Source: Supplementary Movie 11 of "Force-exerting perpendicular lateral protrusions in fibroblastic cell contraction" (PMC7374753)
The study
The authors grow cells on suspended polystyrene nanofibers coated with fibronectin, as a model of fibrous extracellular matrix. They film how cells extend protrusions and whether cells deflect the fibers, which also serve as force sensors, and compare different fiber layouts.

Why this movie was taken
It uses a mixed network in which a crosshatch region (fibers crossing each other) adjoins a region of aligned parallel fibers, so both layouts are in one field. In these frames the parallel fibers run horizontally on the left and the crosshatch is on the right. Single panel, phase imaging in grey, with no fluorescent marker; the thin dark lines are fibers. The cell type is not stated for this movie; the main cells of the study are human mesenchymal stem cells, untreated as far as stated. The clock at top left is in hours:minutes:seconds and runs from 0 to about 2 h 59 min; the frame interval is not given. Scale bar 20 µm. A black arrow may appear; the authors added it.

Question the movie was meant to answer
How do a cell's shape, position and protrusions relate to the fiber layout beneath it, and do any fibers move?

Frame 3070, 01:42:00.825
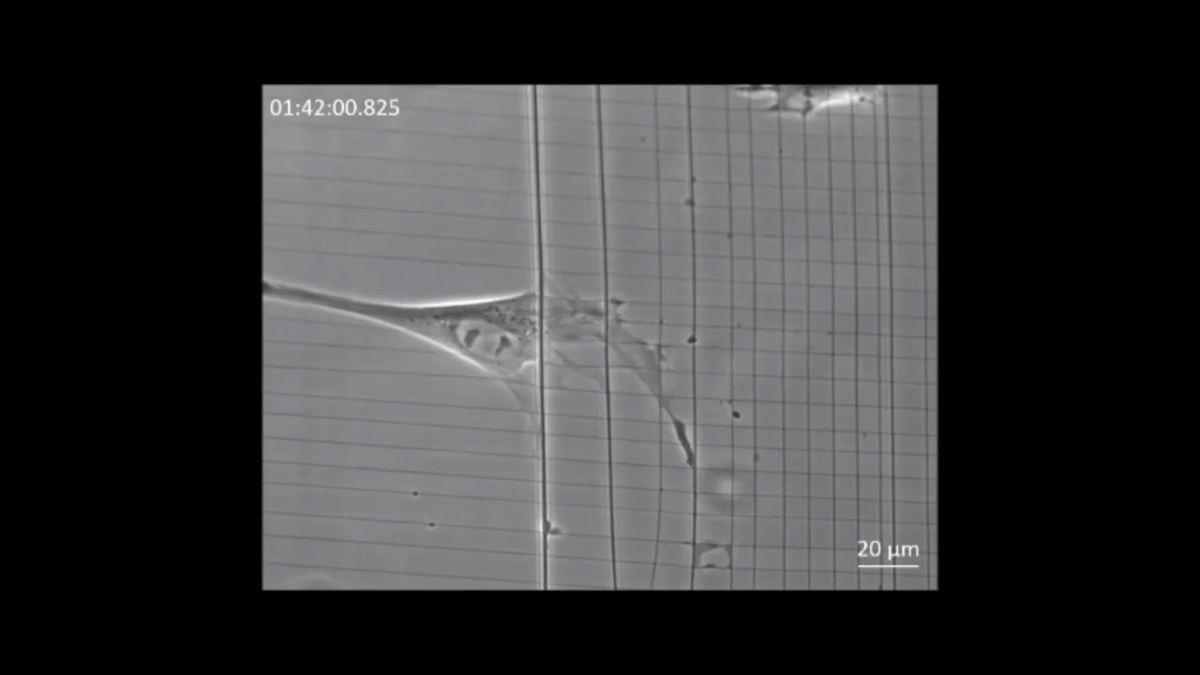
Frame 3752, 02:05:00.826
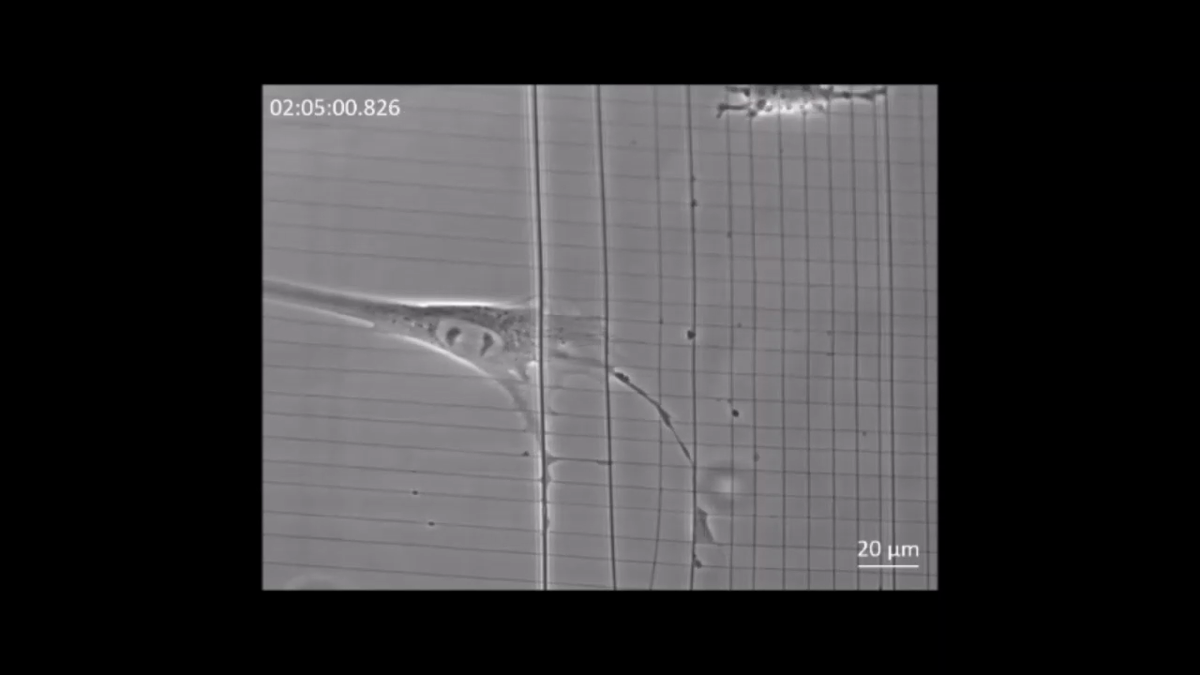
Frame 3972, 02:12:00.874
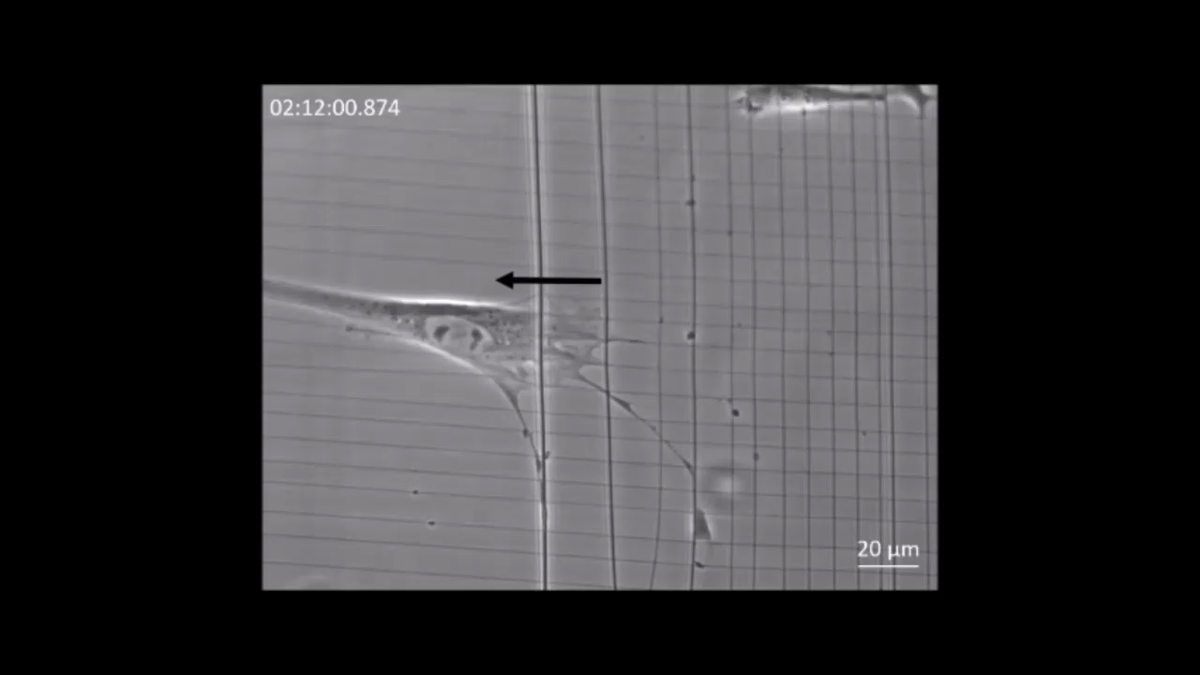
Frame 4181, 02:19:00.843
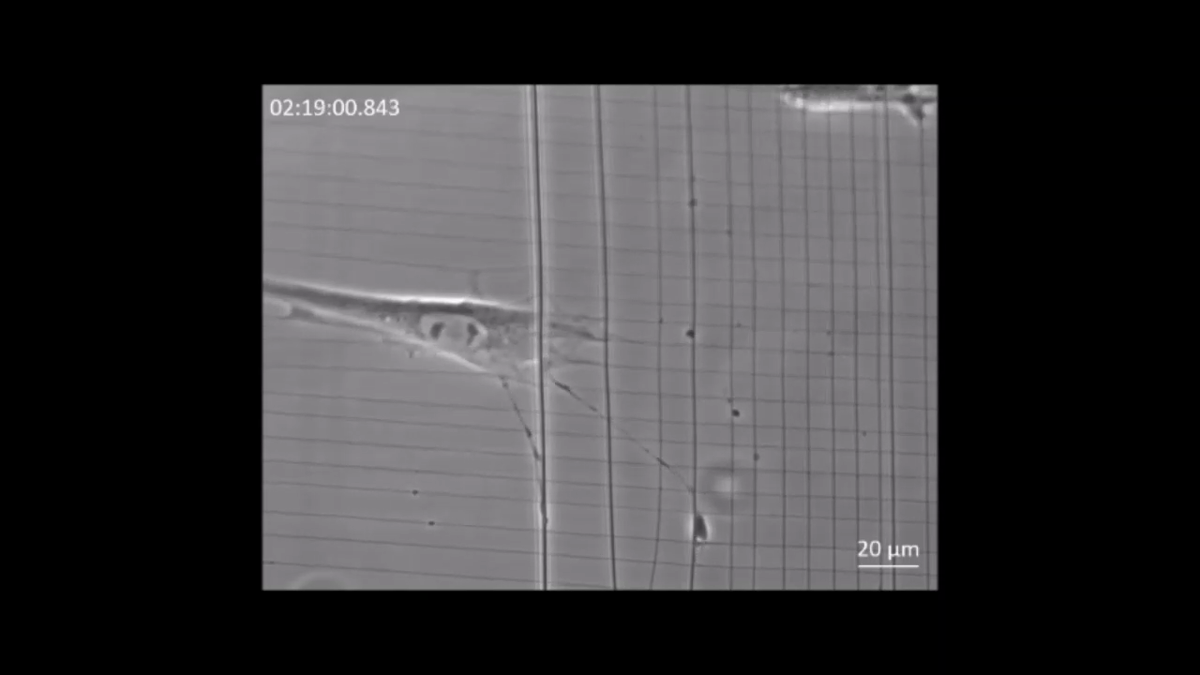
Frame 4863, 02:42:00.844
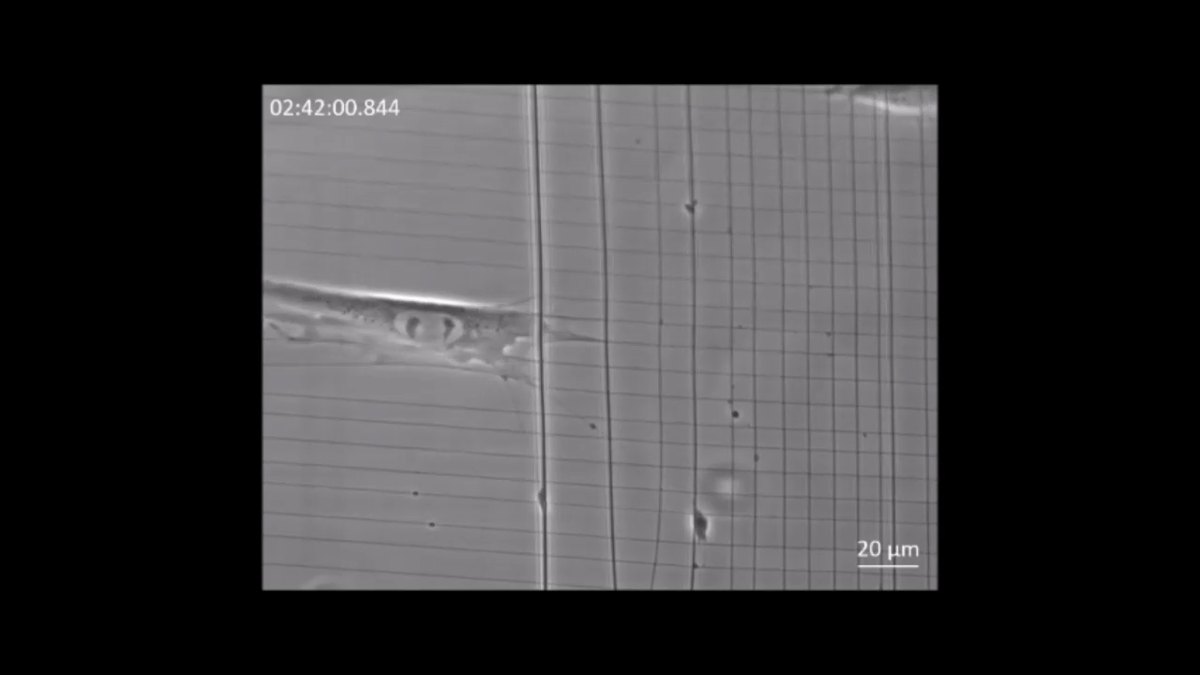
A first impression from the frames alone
The neighbouring fiber starts to bend before a bridging protrusion can be seen. Seen: at 2:12-2:13 the fiber is at rest and the gap looks empty. In my notes it begins to bend at about 2:14, when only tiny flank spikes are visible, while a thin process spans the gap clearly only by about 2:16. Inference: first contact and pull are probably made by a filopodium or membrane thread below phase resolution, so the fiber reports contact earlier than the image does. If so, the onset of force in lateral protrusions is systematically dated too late by phase imaging.

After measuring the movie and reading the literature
Fiber bends before the thin bridge is visible
In one event, a fiber beside a cell starts bending toward it about two minutes before a thread joining them shows clearly in the film, most likely because one picture a minute, focus and video compression hide a very thin thread.

The event is real, but it is one event in one cell. The link that pulls is not seen at onset, there is no membrane label, and no formal detection limit was measured, so its cause is inferred.

A cell that has moved from the crosshatch to aligned fibers lies below an unloaded fiber. Near the later contact that fiber is steady for half an hour (SD 0.17 px), may start to move at 2:13 (0.8 px), and is clearly pulled at 2:14 (2.75 px, about 1 µm). It bends to about 3.3 µm and snaps back in one step near file frame 4390. The next fiber stays within about 0.7 px, so drift and focus do not explain it. The exact onset is blurred: another stretch of the fiber reads up to 1 px at 2:10-2:12.

The thread is late in the image. At 2:14 there are short spikes on the flank, and the upper two thirds of the gap are at background. At 2:15 there is at most a faint trace. At 2:16 a complete line crosses the gap. The reader's order is right, by about two images.

A mechanical link probably exists at 2:14, since the fiber is pulled toward the cell with its greatest bend near the later thread. The movie can lose such a link: at 2:17 the upper part of the thread seen at 2:16 falls back to background while the fiber remains bent by 6 px, and two file frames of the same 2:16 image differ twofold in thread contrast. Thinness, defocus and compression are each possible, so "below phase resolution" cannot be singled out. With engagement taking about 2 s, approach and attachment also fit between two images.

The wider claim, that force onset is systematically dated too late, is not supported. None of five other movies opened shows it. In the one measured, Movie 10 at about 1 s, the twine is plain before contact and most fiber motion is common to the whole fiber. The authors also take force from deflection with a 2 µm threshold; here that is crossed at about 2:17, after the thread is visible.

A small nub hangs from the fiber at 2:08-2:10 where the thread later attaches. It could be an earlier touch without load, or residue from retraction at about 1:15-1:37. A darker speck sits elsewhere on the same fiber, so I give it little weight.

The paper reports twine engagement, brief twine forces and this protrusion (Fig. 5d); I did not find this delay in it. It is a small example of a known process seen through a limited recording. Raw 1 s images with a membrane or actin label would settle it.

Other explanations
1. Drift, focus or tracking error. Against: the next fiber stays within about 0.7 px while this one reaches 9.4 px. Under 2%.
2. Thread out of the focal plane rather than too thin. Fits as well as thinness and cannot be separated from it; it is a variant of the best explanation (about 30% as the main reason for invisibility).
3. Old membrane tether left when the cell retracted from these fibers at about 1:15-1:37, later tightened. For: history of contact; a nub under the fiber at x 472 at 2:08-2:10, where the thread later attaches. Against: fiber at rest from about 1:40 to 2:12; nub gone at 2:11-2:15; one speck elsewhere on the same fiber is darker than the nub (-4.2 against -3.7). About 15%.
4. Pull passed along the fiber from outside the view. Against: at 2:14 displacement falls from 2.75 px near the contact to 1.1 px at x 300-330. Under 5%.
5. The reader's wider claim, that phase imaging systematically dates force onset too late. Not supported: 1 event, 1-min sampling, opposite order in the 1 other movie measured; and the authors date force from fiber deflection (2 µm or more), not from seeing the process.

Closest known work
Nearest paper opened: PMC7374753 (the source). Same: twine engages a neighboring fiber, pulls briefly, matures into a PLP. Differs: its examples show the twine first and deflection later. Left as new: only the 2-min lead of fiber motion over a visible thread in 1 event.
PMC6689027 (abstract only): filopodia adhere to matrix and carry cell-generated pulling forces; laser-trapped beads, not fibers.
PMC5668372 (abstract only): platelet filopodia extend, attach and pull fibrin fibers; different cell, nothing on visibility in phase in the abstract.
PMC2910478 (abstract only): filopodia as a link between protrusion and contraction.
In 5 searches of titles and abstracts I saw none stating that suspended-fiber motion dates contact earlier than phase imaging; the search was limited.

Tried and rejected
First fiber tracker lost the target once it bent and jumped to its neighbor; replaced by displacement from a fixed baseline. First script ran out of memory. Nub test: nub -3.7 grey levels; other specks on the target fiber reach -4.2 (x 440) and -3.2 (x 442), and on the next fiber -3.3 and -3.0, so the nub is only suggestive. The Movie 10 tracker jumped at several columns; only smooth columns were used, and the fiber's ends moved 5-7 px against 8-10 px near the twine, so most motion there is common to the whole fiber. No synthetic thread was added; the lost thread at 2:17 is the only internal check on detection. No force model fitted.

